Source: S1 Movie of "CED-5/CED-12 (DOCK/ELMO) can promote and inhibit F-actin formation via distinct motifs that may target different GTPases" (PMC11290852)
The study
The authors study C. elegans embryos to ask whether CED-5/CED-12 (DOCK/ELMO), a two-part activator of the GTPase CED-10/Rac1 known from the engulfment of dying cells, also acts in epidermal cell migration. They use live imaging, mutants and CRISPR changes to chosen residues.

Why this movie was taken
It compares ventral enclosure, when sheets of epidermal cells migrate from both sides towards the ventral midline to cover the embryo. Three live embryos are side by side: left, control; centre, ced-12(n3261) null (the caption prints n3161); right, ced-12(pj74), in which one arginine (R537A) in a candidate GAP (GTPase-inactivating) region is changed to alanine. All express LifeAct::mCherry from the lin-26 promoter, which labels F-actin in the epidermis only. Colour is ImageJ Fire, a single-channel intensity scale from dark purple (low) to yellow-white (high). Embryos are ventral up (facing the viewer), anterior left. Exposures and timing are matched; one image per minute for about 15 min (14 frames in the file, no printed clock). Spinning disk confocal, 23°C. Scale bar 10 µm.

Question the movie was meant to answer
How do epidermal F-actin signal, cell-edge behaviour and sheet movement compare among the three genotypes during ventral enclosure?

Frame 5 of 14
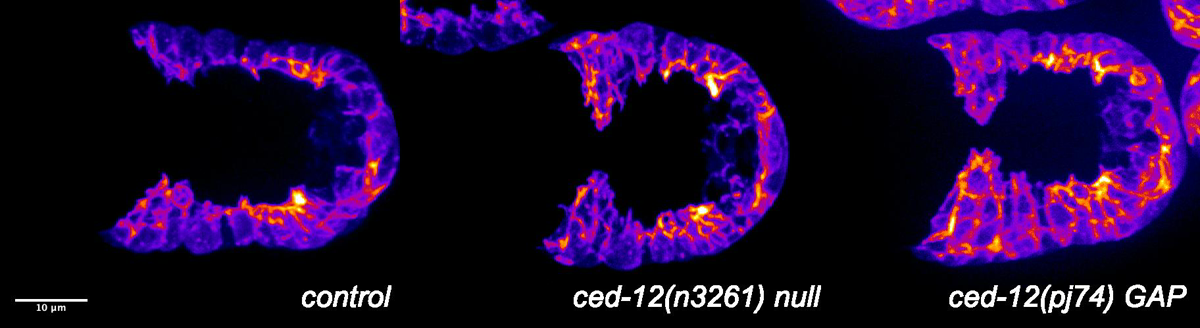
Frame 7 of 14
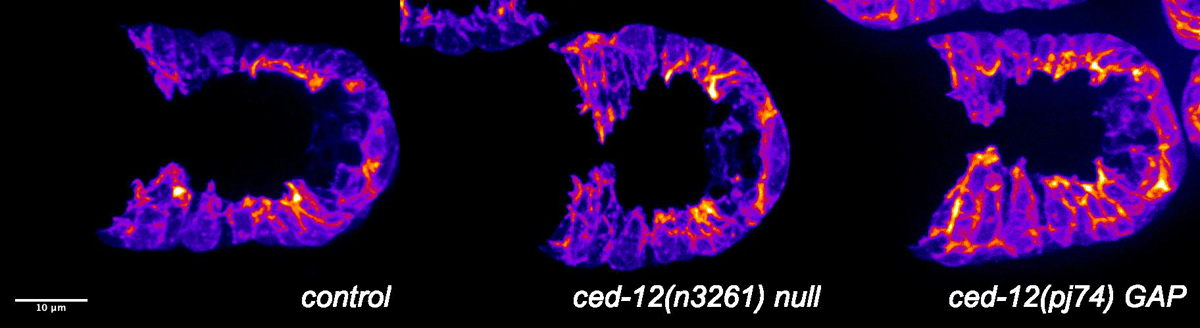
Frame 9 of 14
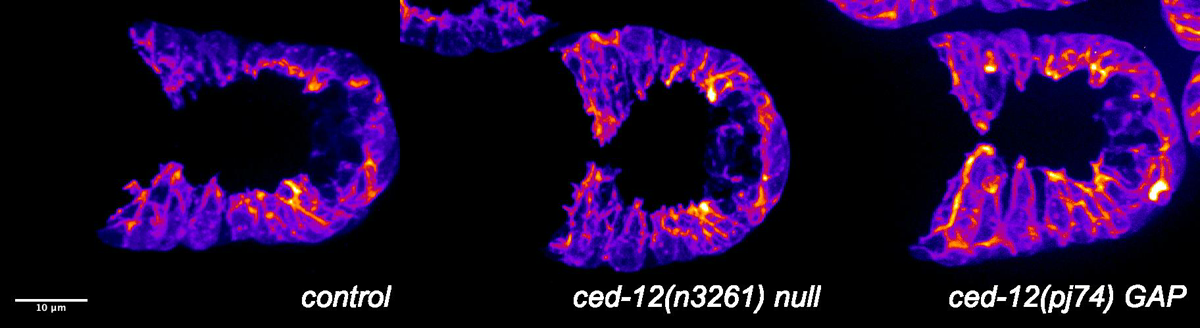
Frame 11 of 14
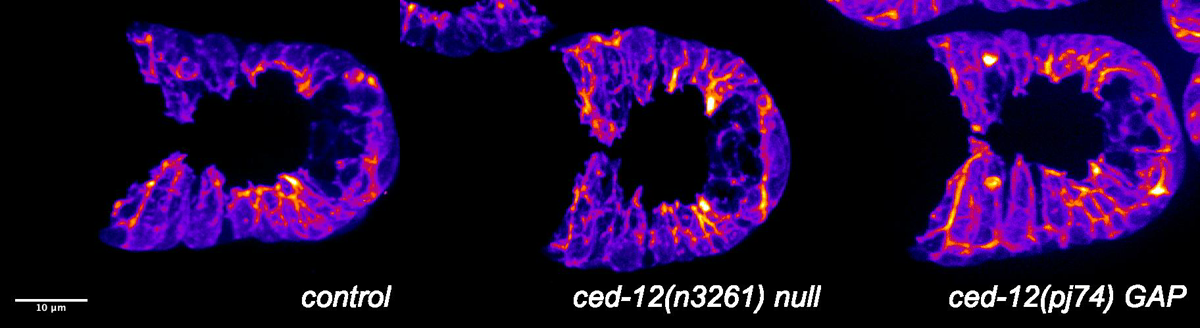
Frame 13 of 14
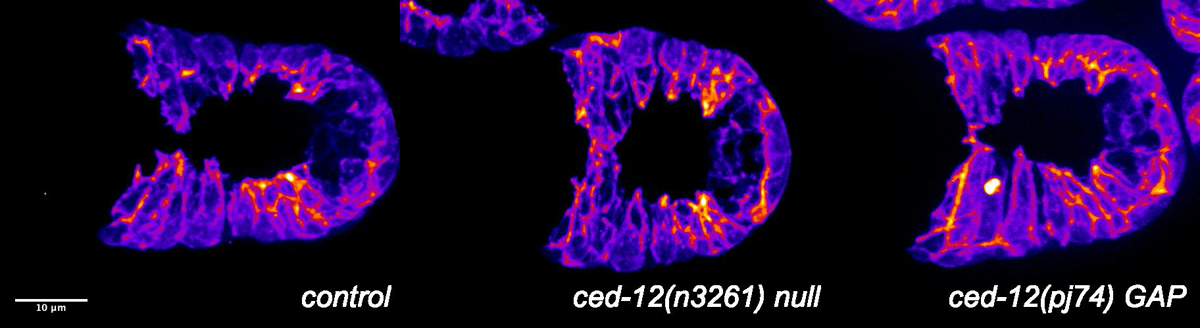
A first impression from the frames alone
F-actin rings and foci form once per flank at near mirror-image positions in control and pj74. The notes treat the rings as scattered events. Compared across the whole movie, the control's two ring-to-focus events (one flank frames 4-8, the opposite flank by frame 10 and on to 14) lie at nearly the same anteroposterior level, roughly 8-9 µm from the future midline and directly behind the leading tips. The two anterior events in pj74 (one flank focus at frames 9-11, opposite flank ring at 8-9 becoming a focus at 12-14) are also almost mirror images, at a similar distance. The flank that goes first differs between the two embryos, and the delay differs (about 6 min in control, about 3 min in pj74). Repetition of place but not of order suggests that a homologous left-right cell pair carries out a stereotyped event, such as engulfing a bilateral corpse or debris, or that a fixed feature of that pair (apical cup, nucleus-sized compartment) recruits actin, rather than random macropinocytosis. Positions are estimated by eye from the frames; the cell identity is inference.

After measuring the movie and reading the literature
Paired actin rings match known dying-cell sites
In two of two worm embryos, one control and one mutant, bright actin rings or cups appear at roughly mirror-image places on the two sides, at the sites where the paper already maps a left-right pair of dying cells (C1 and C2) being swallowed by matching skin cells.

What cannot be tested here comes first. The movie has no marker for dying cells or lineage and no mutant lacking cell death, so the identity of the rings is inferred.

During ventral enclosure the front epidermal cells stretch towards the midline. In both embryos the reader named, one control and one pj74, a dark-centred ring or cup of F-actin appears inside a front cell on each flank (4 of 4 flanks) and brightens to a spot. The one null embryo shows no equally bright spot there, 0 of 2 flanks. Left and right spots agree along the body axis within 1.0 and 0.6 µm, but their distances from the midline differ by 2-4 µm. Such an axial match would arise by chance 2-10% of the time, so position alone is weak proof. The lower flank leads in control by 5-7 min, the upper in pj74 by 2-3 min. Control's upper flank also has a second ring in the next cell back, so 'once per flank' is not exact.

The reader's first idea, a homologous pair of skin cells each eating a stereotyped corpse, is very probably right and is already in the paper. The text names C1 (left), C2 (right) and C3 (left), eaten by the migrating epidermal cells. Fig 4A shows such rings carrying the corpse receptor CED-1; Fig 4B maps C1 and C2 as mirror images with C3 just behind C1; Fig 4D shows the same crescents. Fig 6A arrows C2 at the lower-flank site in control and pj74, and Fig 1A confirms that left is on top. Haley 2018, the nearest other paper I opened, names the two engulfing cells and times the deaths just after enclosure begins.

Some results limit this. My spot detector also flags leading tips and a front cable in pj74, and my ring detector and diameter fits mostly failed. The filled look of the spots may come from saturation or focal plane: Fig 6A's pj74 embryo shows a crescent at this site at a similar stage. In S2, a surviving null has one ring on one flank, followed by a bright rim patch I cannot interpret; the dying null shows none.

What is left is the order: right first in one embryo, left first in the other. Two embryos of different genotype cannot show more than scatter. Scoring C1 and C2 closure in many controls with CED-1::GFP would settle it; a ced-3 mutant should lose both rings.

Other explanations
1. Fixed structure such as a nucleus outlined by actin, or an apical cup; about 3%. For: similar place on both sides, dark centre. Against: local signal rises about twofold or more at all 4 sites, and one focus is gone in one frame (pj74 upper f11-12); larger round nucleus-like bodies lie deeper in the cells.

2. Random macropinocytosis or actin bursts; about 3%. For: ring-to-focus form is similar; chance match of positions is 2-10%; compact spots of lower brightness occur elsewhere. Against: the sites coincide with the corpse sites in Figs 4B and 6A. Not tested with a fluid or corpse marker.

3. Display or focal-plane artefact as the whole cause; under 2%. For: saturation; Fig 6A's pj74 embryo at a similar stage shows a crescent at the lower site where the movie shows a filled spot, which would fit a different plane if it is the same embryo (likely by eye, not proven). Plane change could also explain the loss of the pj74 upper focus at f12. Against: events develop over consecutive frames and at different times on the two flanks. It may well explain the filled look, not the rings.

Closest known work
PMC11290852, the source paper (opened; figures above): same marker, stage, cells and corpse sites. Left over: order and delay between sides.

PMC6107108, Haley 2018 (opened): nearest other paper. C1 engulfed by ABplaapppa, C2 by ABpraapppa, C3 by ABplaapppp; deaths shortly after ventral enclosure starts (~320-330 min); GFP::moesin shows polymerised actin under the pseudopods. Differs: other reporters; no left-right order in the passages read.

PMC8769646, eLife 2022 (opened): same C1-C3 map at ~330 min. Differs: autophagosome markers.

PMC2751444, MTM-1 2009 (search listing only; not opened): control of corpse engulfment.

Left as new: only that the first side to close differed between two embryos.

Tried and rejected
Ring-template matching gave 200-228 hits per embryo and could not separate these rings from cell outlines. Ring-diameter fitting was unstable on most frames, including all of pj74 after the cup stage and control lower f5. Tip tracking failed when null flanks merged and jumped to side protrusions in control, so midlines are by eye. The focus detector in S2 flagged many saturated patches per frame and was uninformative there. A chance test on positions gave only 2-10%, so position alone was dropped as main proof. A search for left-right variation in corpse timing found no matching paper.

